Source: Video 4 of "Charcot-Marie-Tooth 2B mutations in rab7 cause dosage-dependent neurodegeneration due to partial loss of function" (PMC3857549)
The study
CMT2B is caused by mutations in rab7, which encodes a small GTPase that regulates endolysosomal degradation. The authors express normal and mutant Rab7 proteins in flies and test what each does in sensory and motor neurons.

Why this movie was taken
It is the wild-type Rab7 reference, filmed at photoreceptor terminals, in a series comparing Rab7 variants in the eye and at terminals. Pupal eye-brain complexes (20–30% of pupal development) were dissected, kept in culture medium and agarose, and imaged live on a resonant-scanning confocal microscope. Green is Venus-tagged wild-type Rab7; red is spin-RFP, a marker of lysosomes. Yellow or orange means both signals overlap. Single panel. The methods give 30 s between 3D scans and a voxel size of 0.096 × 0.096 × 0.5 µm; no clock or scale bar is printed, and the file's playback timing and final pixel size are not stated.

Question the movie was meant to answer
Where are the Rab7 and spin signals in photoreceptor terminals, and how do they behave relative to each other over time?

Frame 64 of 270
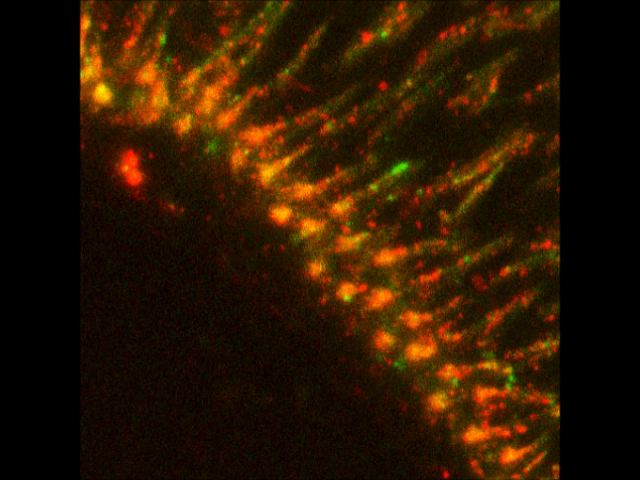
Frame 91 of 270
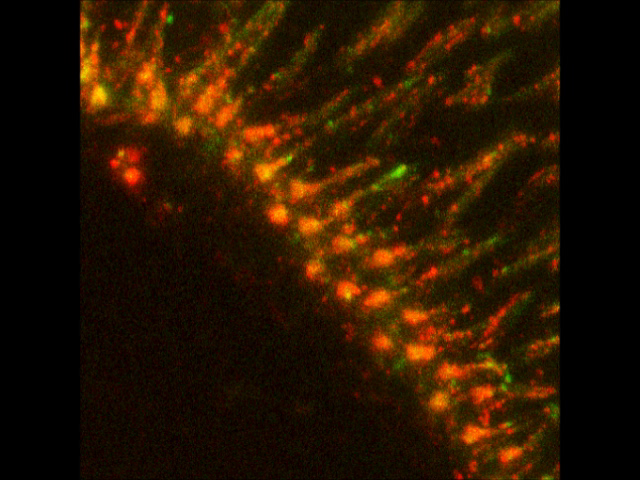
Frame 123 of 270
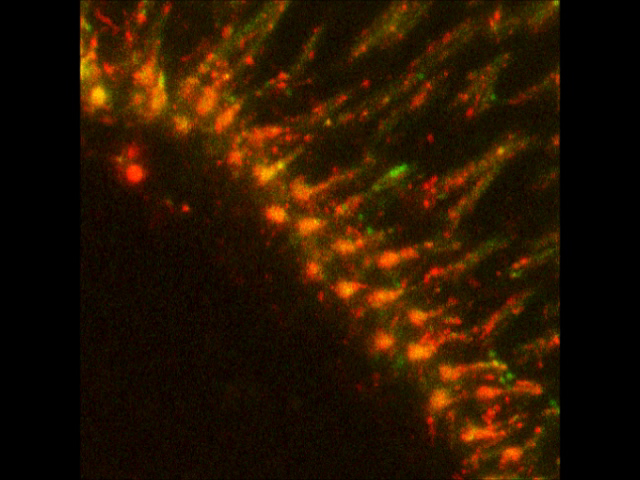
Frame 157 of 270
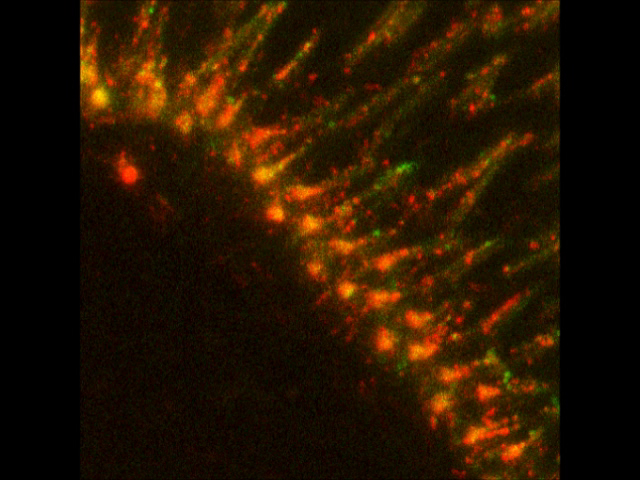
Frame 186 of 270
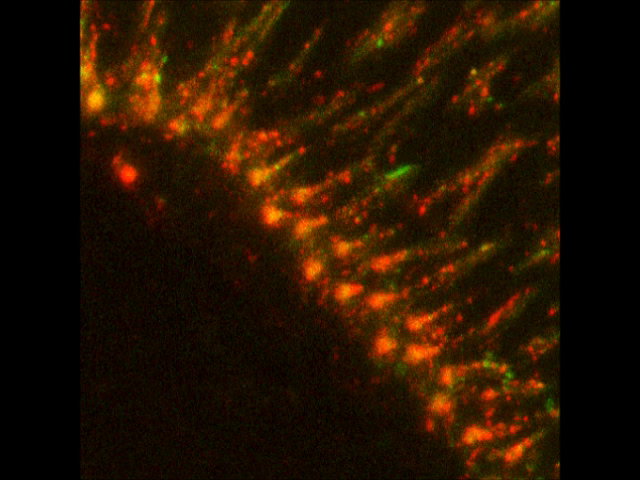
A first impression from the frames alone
The terminal apparently belonging to the Rab7-rich body's axon disperses its joint Rab7-spin pool and does not recover. In frames 1-54 this ending is compact and bright, with overlapping Rab7 and spin, and it is still compact at frame 64. It weakens over about frames 77-100. From about frame 123 it is a loose scatter of small, mostly spin-bearing puncta that persists to frame 270, while several adjacent terminals stay compact. My notes said that all terminal pools persist, so this is an exception. It is striking that the same axon seems to hold the brightest, unusually spin-poor Rab7 body. Inference: the terminal may be exporting or breaking up its degradative pool, with the Rab7 body a backlog or staging compartment, or this axon may be stressed or remodelling. The main alternative is a tilt or focal shift, since some front-row endings brighten over the same period.

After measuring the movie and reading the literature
One nerve ending fades, possibly leaving focus
One photoreceptor ending that starts as a bright clump of degradation markers fades into scattered dots over about half an hour, and so does a second of the 26 endings tracked, but without depth data slow movement of the tissue through the imaged plane cannot be told apart from a real break-up and is somewhat more likely.

What cannot be tested comes first: the file has no depth information and no membrane label, so signal leaving the imaged section and signal dispersing inside the ending cannot be separated directly.

The first reader was right about the pixels. An ending in the second row of photoreceptor terminals starts as a compact clump carrying the late-endosome protein Rab7 and the lysosomal marker spin, and ends as loose scatter. Over about 60 distinct scans its red falls to 0.52 and green to 0.35, while seven neighbours keep 0.81-1.08 of their red. The fall starts near frame 36, steepens after frame 90 and does not reverse. It is one of 2 such endings among 26 tracked, so not a lone exception; one K157N ending looks similar.

The link to the Rab7-rich body is not supported. It rests on one pair. The body shrinks and dims, whereas a growing backlog would not; its decline matches the ending's no better than ordinary neighbours do, and the match vanishes on detrending. The shaft gains no signal. A strand seems to join the two for part of the movie, but may also run past the ending; no axon was traced.

Slow movement of tissue through the section is my leading account, at about 55%. Red rises at the brain-side edge of the row and falls behind it even after sideways drift is removed: 1.17 at the edge, 0.74 at 60-75 pixels. The 22 endings that are not extreme follow the same gradient (Spearman -0.62). Both endings that brighten are at the edge; both that dissolve lie behind. PMC4728134 describes lamina rotation and drift in such cultures.

Several measurements count against it. Eight of 10 endings set back at least 45 pixels keep 0.77-0.96 of their red, and this ending lies far below the gradient. The brightening endings change earlier than it falls, and scan-by-scan coupling is weak or absent. Its remnants are sharp. I therefore give a real local break-up about one in three, and the body link under one in twenty.

The source paper counts compartments and scores five-minute conversion in Figure 5, but follows no terminal pool through a movie in the passages and figures examined. If real, the new part would be the spontaneous break-up in a fly photoreceptor ending; its cause and mechanism are untested. Full-depth stacks would decide. Interest is low.

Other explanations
(1) Genuine local dispersal or reshaping of the clump, about 35%. For: 8 of 10 equally set-back endings persist; T is an outlier; puncta are sharp; a similar ending in K157N, which lies in the front row, so a copy of the main movie's edge-gain pattern would not explain it (no gradient was measured there). Against: the field-wide gradient and edge gainers; no rise on the shaft (red 57.6 to 35.6) or below T (102.6 to 49.4), so no sign of export or in-plane conservation; the puncta count in the area shows no clear trend (5-10). (2) Causal link to the Rab7-rich body, under 5%. For: a thin yellow-green strand seems to join body and T at frames 64-116, and both decline (raw r 0.89). Against: T follows its neighbours more closely (0.97); detrended body-T r -0.22, first differences -0.18; n=1 body-ending pair. The second loser has a yellow-green shaft at the start but no comparable bright body seen near it; K157N has green bodies on shafts elsewhere in the field, and none of these axons was traced. Near frames 80-116 a strand also seems to run past T towards the front row. (3) Stress or degeneration of one axon, about 5%: no membrane or injury marker, untestable here. (4) Bleaching, duplicate frames or clipping alone: not supported by neighbours or distinct-scan measurement.

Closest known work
Nearest opened: PMC4728134 (passages), cultured pupal fly photoreceptors; describes lamina rotation in culture and names drift and phototoxicity; same preparation type, but no Rab7 or spin. PMC8321675 (passages): endolysosomes in tadpole olfactory terminals diffuse faster during induced remodelling; similar to rival 1, but different animal, marker and an added stimulus. PMC5816708 (passages): review of local endolysosomal degradation at terminals; no spontaneous dispersal in the passages read. PMC2998435 (passages): Rab7 and receptor accumulation in v100 mutants; no time course of one ending. PMC3585007 (abstract only): lysosome transport from zebrafish terminals. Left as new if real: spontaneous break-up of a joint Rab7-spin clump in a single fly photoreceptor ending. Seven literature searches are not proof of absence.

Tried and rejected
Bleaching as sole cause (neighbours hold). Uniform in-plane slide as sole cause: registration shrinks the edge gain (1.41 to 1.17) but leaves the gradient. A simple uniform tilt as full cause: 8 of 10 set-back endings keep at least 0.77. Fragment count in T's area: 5-10, no clear trend, uninformative. Exported signal on the shaft: none gained. Body-terminal coupling: raw correlation is shared decline only. Gainer-T coupling: weak or opposite after detrending, with different timing. Regional sharpness: modest fall in shafts near T (10.4 to 8.4), smaller elsewhere; not diagnostic. A check shaft tracks were not used because they hop between puncta. Not done: close-up of the Q67L loser, gradient test in other movies, axon tracing.

